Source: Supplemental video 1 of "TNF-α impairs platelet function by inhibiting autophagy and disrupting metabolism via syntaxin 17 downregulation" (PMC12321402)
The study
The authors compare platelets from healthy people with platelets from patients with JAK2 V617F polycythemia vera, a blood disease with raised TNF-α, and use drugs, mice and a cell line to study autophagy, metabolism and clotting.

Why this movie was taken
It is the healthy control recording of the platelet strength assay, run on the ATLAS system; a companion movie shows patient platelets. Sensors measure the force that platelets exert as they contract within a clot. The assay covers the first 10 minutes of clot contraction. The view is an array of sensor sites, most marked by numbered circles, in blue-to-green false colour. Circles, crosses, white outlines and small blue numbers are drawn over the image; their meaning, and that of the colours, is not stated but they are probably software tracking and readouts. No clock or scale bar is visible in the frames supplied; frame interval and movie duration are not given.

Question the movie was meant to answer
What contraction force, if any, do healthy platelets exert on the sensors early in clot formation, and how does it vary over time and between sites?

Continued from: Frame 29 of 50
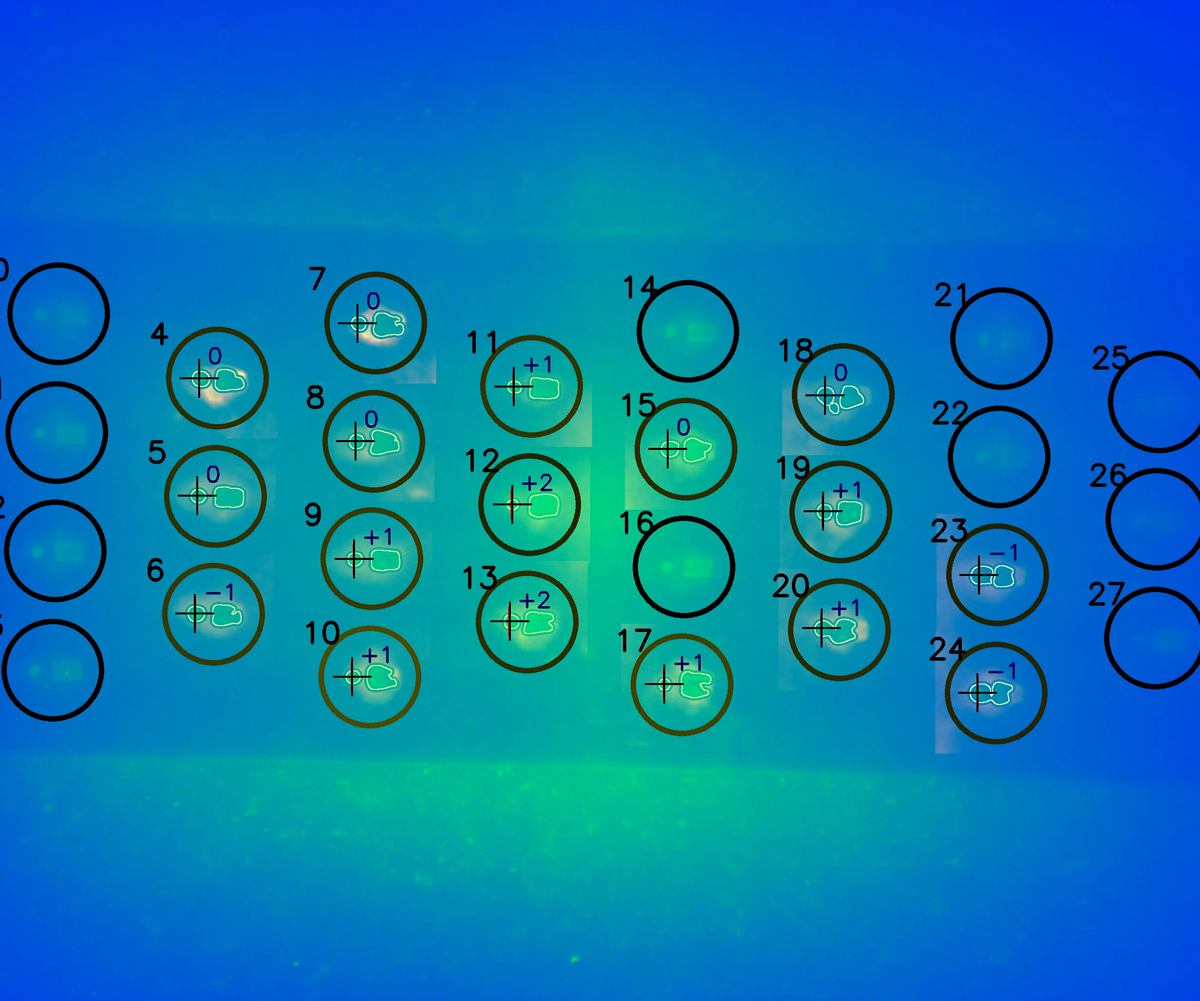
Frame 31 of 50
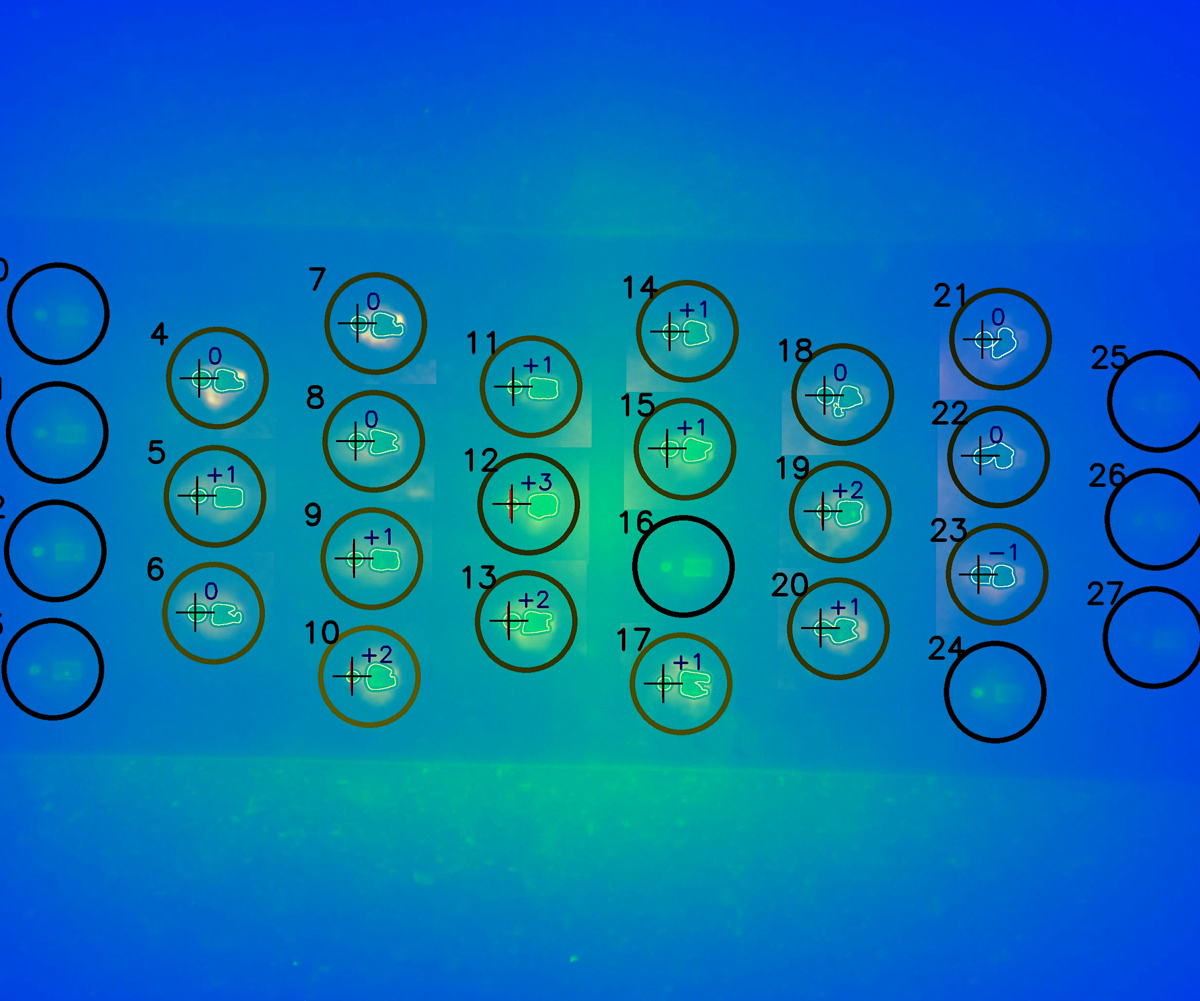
Healthy platelets are probably starting to pull at some sites, though still only slightly. Readings held or slipped at first, then sites 5, 6, 9, 10, 12, 14, 15, 19 and 22 each rose by one unit in a single step while no tracked site fell. Site 12 reached +3. Aggregates tightening in parallel as αIIbβ3 links engage myosin IIA could do this, but separate clots would hardly be expected to step together. The array drifts back by about 0.8 image pixel and the field dims by about 5% over the same two frames, so a shared tracking offset may explain part of the synchrony.

Posts outside the tracking offer a check. In the untracked column beyond sites 4 to 6, three posts move 1.6 to 2.1 pixels toward their blocks after drift is removed, while the fourth stays put. A purely shared artefact should have moved all four, so the first contractions are probably genuine.

Sites 4 and 7 keep the brightest material beside their blocks yet still read 0, which again suggests that platelet mass alone does not load the post.

Tracking gained sites 14, 21 and 22 but dropped 24. A broad glow still surrounds the block and post there, so its aggregate probably remains and only the software lost it.

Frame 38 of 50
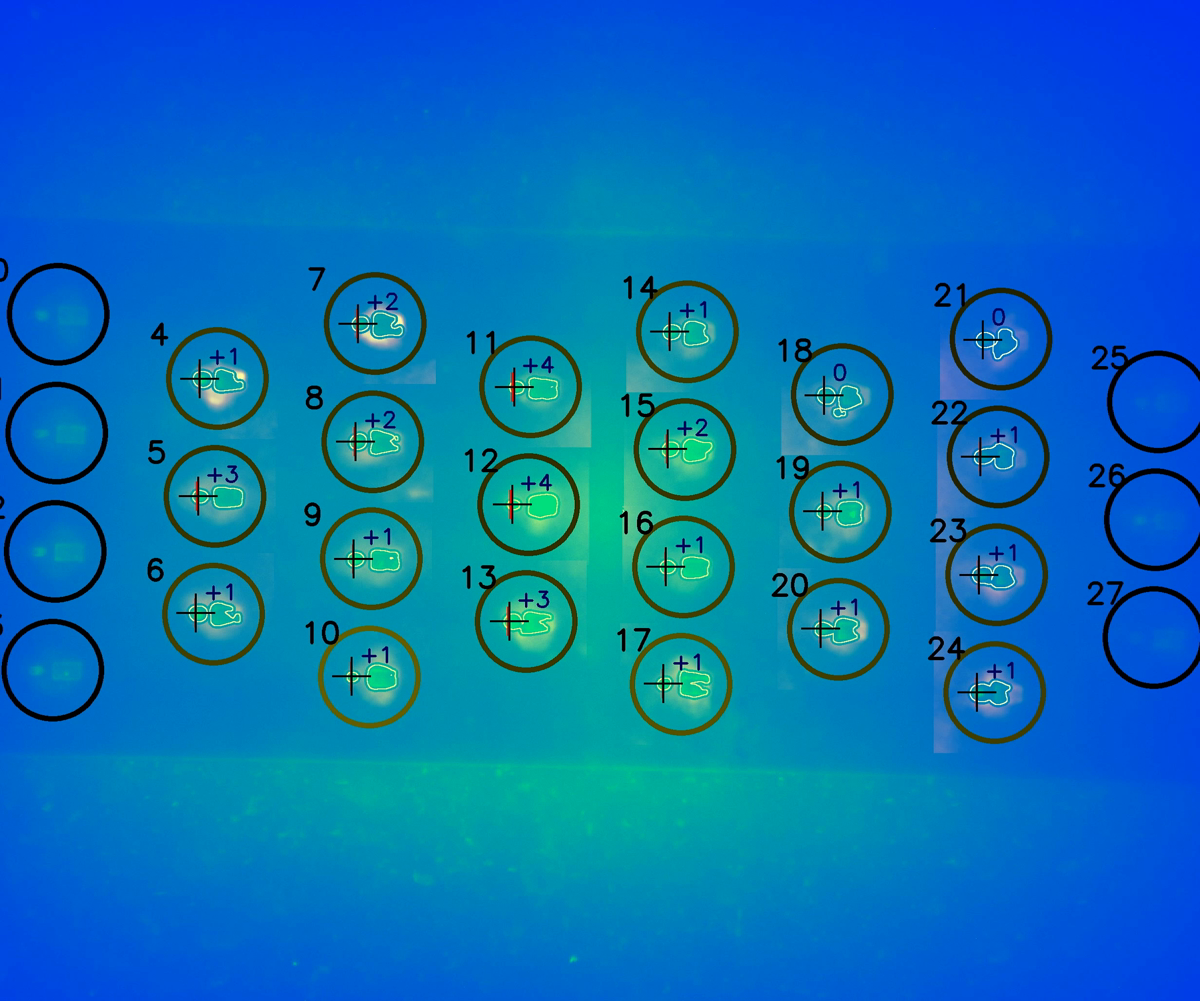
Healthy platelets now appear to be contracting at several sites, with myosin IIA tension probably reaching the posts through aggregates that have become taut. Site 11 climbs from +1 to +4 without slipping back, while sites 5, 7 and 8 each gain two units, at different moments. Site 12 reaches +4 and site 13 holds +3. This staggered, sustained rise fits independent clots tightening better than the shared offset I considered for the earlier synchronous step, and no tracked site now reads negative.

The posts visibly bend. At sites 11 and 12 the outlined post has slid off its crosshair toward the block. In the untracked column beyond sites 4 to 6, posts stand 3.6 to 6.2 image pixels closer to their blocks than before loading, out of a resting spacing of about 19. The last of the four began moving only around frame 33, so each clot loads on its own schedule. One of these posts looks stretched toward its block, as a flexible post seen from above would when its tip bends over a fixed base.

The pull is uneven: sites 18 and 21 stay at 0, site 17 at +1, and sites 10 and 19 each lose a unit, although one-unit changes remain within noise. Sites 4 and 7, which I read as attached but not pulling, now show +1 and +2, so their bright aggregates may simply have loaded late, at least at site 7.

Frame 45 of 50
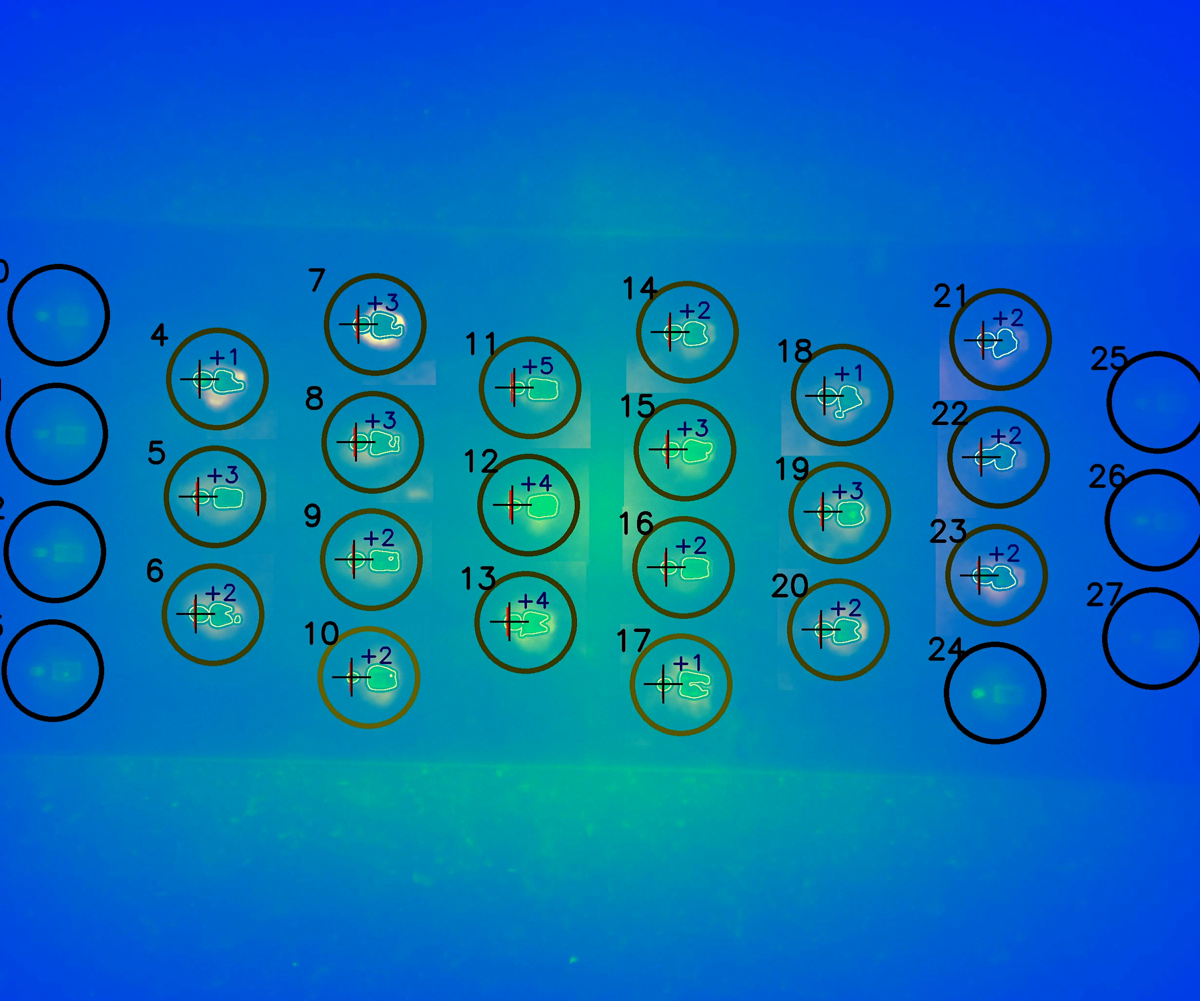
Healthy platelets are now tightening most of the tracked clots, and tension is probably still building as myosin IIA shortens the linked aggregates. Sixteen of the 20 sites still tracked end higher and none lower. The rises are staggered: sites 16 and 18 step up early, 22 next, then 14, 15, 20 and 23. Sites 19 and 21 gain two units in separate steps, and site 11 reaches +5. Posts in the untracked column beyond sites 4 to 6 creep about one image pixel farther toward their blocks, so the gains do not depend on the tracking software.

The laggards at 18 and 21 are now positive, so late loading probably explains part of the earlier spread. Sites 5 and 12 end unchanged at +3 and +4, perhaps because force there is growing more slowly, while 4 and 17 stay at +1, possibly through weaker links to the post.

The glow around the untracked blocks hardly brightens further while their posts keep moving. Contraction of platelets already held in the aggregate, rather than continued recruitment, therefore probably drives the late gains. Site 24 has lost its tracking but keeps its glow, so its aggregate is probably still in place.

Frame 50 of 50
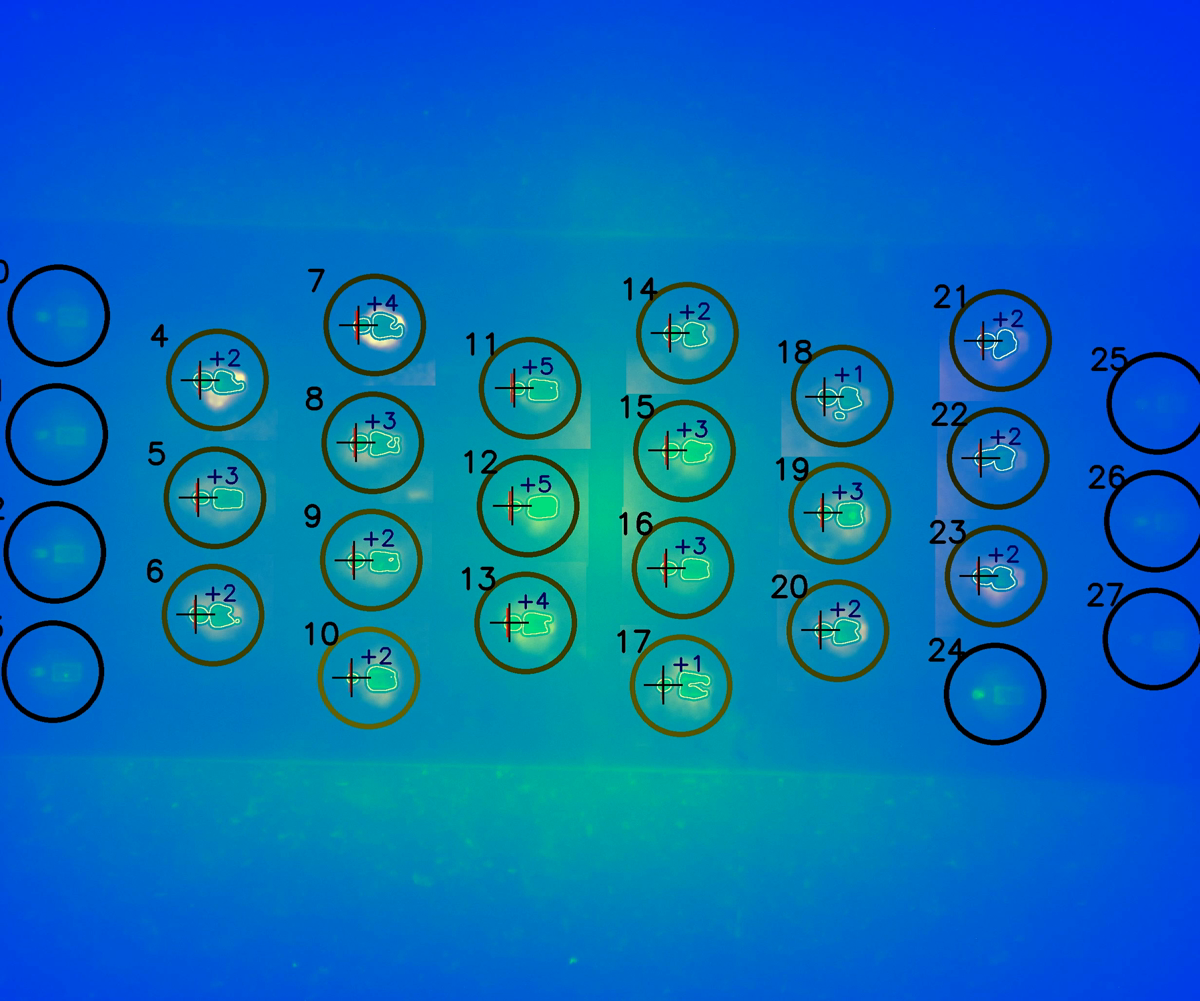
Healthy platelets are now mostly holding the tension they have built, with only slow further tightening. Sixteen of the 20 sites tracked throughout end unchanged. Site 4 gains a unit and holds it, 7 and 12 gain one near the end, and 16 wavers before settling at +3. Site 5's brief rises are flicker. Posts in the untracked column beyond sites 4 to 6 move by no more than half an image pixel, after about one in the previous interval. Contraction may be slowing as resistance from the bent posts approaches myosin IIA's pull, although so short an interval cannot establish a plateau.

Every continuously tracked site ends positive, from +1 to +5 and mostly +2 or +3. Neighbouring sites 11 to 13 are among the strongest, but three or four posts in the dim untracked column have bent about as far, so neither bright imaging nor the centre of the array is needed for a strong pull.

Site 24 reads 0 whenever intermittently tracked, yet its post stands about 2.5 pixels closer to its block than soon after blood arrived. The outline there runs post and block together, so its reading is unreliable. Its glow persists with or without tracking, which supports a real aggregate.

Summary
In this type of assay, platelets captured on a rigid block activate and join through αIIbβ3. Myosin IIA then shortens the aggregate, and once it bridges to the flexible post, the post bends toward the block (PMC6416331). The small numbers probably report post displacement, close to image pixels: posts slide off their crosshairs toward the block as the numbers rise. No clock is shown, so times are frame numbers within a stated 10-minute assay.

Through frame 10 nothing showed blood at the sensors and no post moved. At frame 11 the channel strip darkened, probably as blood arrived. A glow then grew around tracked and untracked blocks alike, probably platelet aggregates, while readings hovered around zero (−1 to +1 at frame 24). The first pulls appeared around frames 29–31. By frame 38 readings were 0 to +4 and posts were visibly displaced. Most clots tightened further by frame 45, and gains slowed by frame 50, when all 20 tracked sites were positive.

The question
Largely answered in relative terms. Healthy platelets exert a contraction that builds after a lag. The mean reading was about 0 at frame 24 (14 sites), 1.6 at frame 38 (the 20 sites still tracked at the end) and 2.7 at frame 50. Final readings range from +1 (sites 17, 18) to +5 (11, 12).

Four posts never tracked, in the column beyond sites 4–6, provide a check. After drift is removed they end about 5 to 8 image pixels nearer their blocks, out of a resting spacing of about 19. Material collecting on a post may inflate this, but the post's outer edge also moves, by about 2 to 5 pixels. Their different start times argue against a shared offset.

Absolute force cannot be given, because post stiffness and scale are not stated, and single readings carry one or two units of noise. In the companion patient recording, 18 of 19 sites tracked at the end read −1 to +1 and one reads +4, but one recording each is not a group comparison.

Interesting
1. Most of the glow appears before most of the pull. Around untracked blocks it nearly stops brightening by about frame 35, while posts keep moving. This fits recruitment first, then myosin compacting what is already there. In other work calcium rises in aggregates before force, and myosin-inhibited aggregates are weaker but larger (PMC6416331). Moderately sure of the order, unsure of the cause. Label platelets and record aggregate area, calcium and force together, with and without blebbistatin, which inhibits myosin.

2. Platelet mass and pull may be separate. Site 4 keeps a bright patch but ends at +2, while 11 and 12 reach +5 with little visible halo; site 7, bright and at +4, is a counterexample. Patient sites 7 and 8 show bright halos yet end at +1 and 0. Attachment to the post or network organisation could matter more than bulk. Low to moderate confidence, because halo brightness is not a calibrated measure of platelets. Measure labelled aggregate volume against force at each site.

3. Strong clots occur in separate parts of the array: sites 11–13 end at +4 to +5, and the untracked column bends about as far, whereas two posts in the opposite end column (25, 27) hardly move. Local platelet delivery or shear could differ along the channel, but the weak end is dim and poorly resolved. Low confidence. Repeat with reversed flow, even illumination and a myosin-inhibited control.

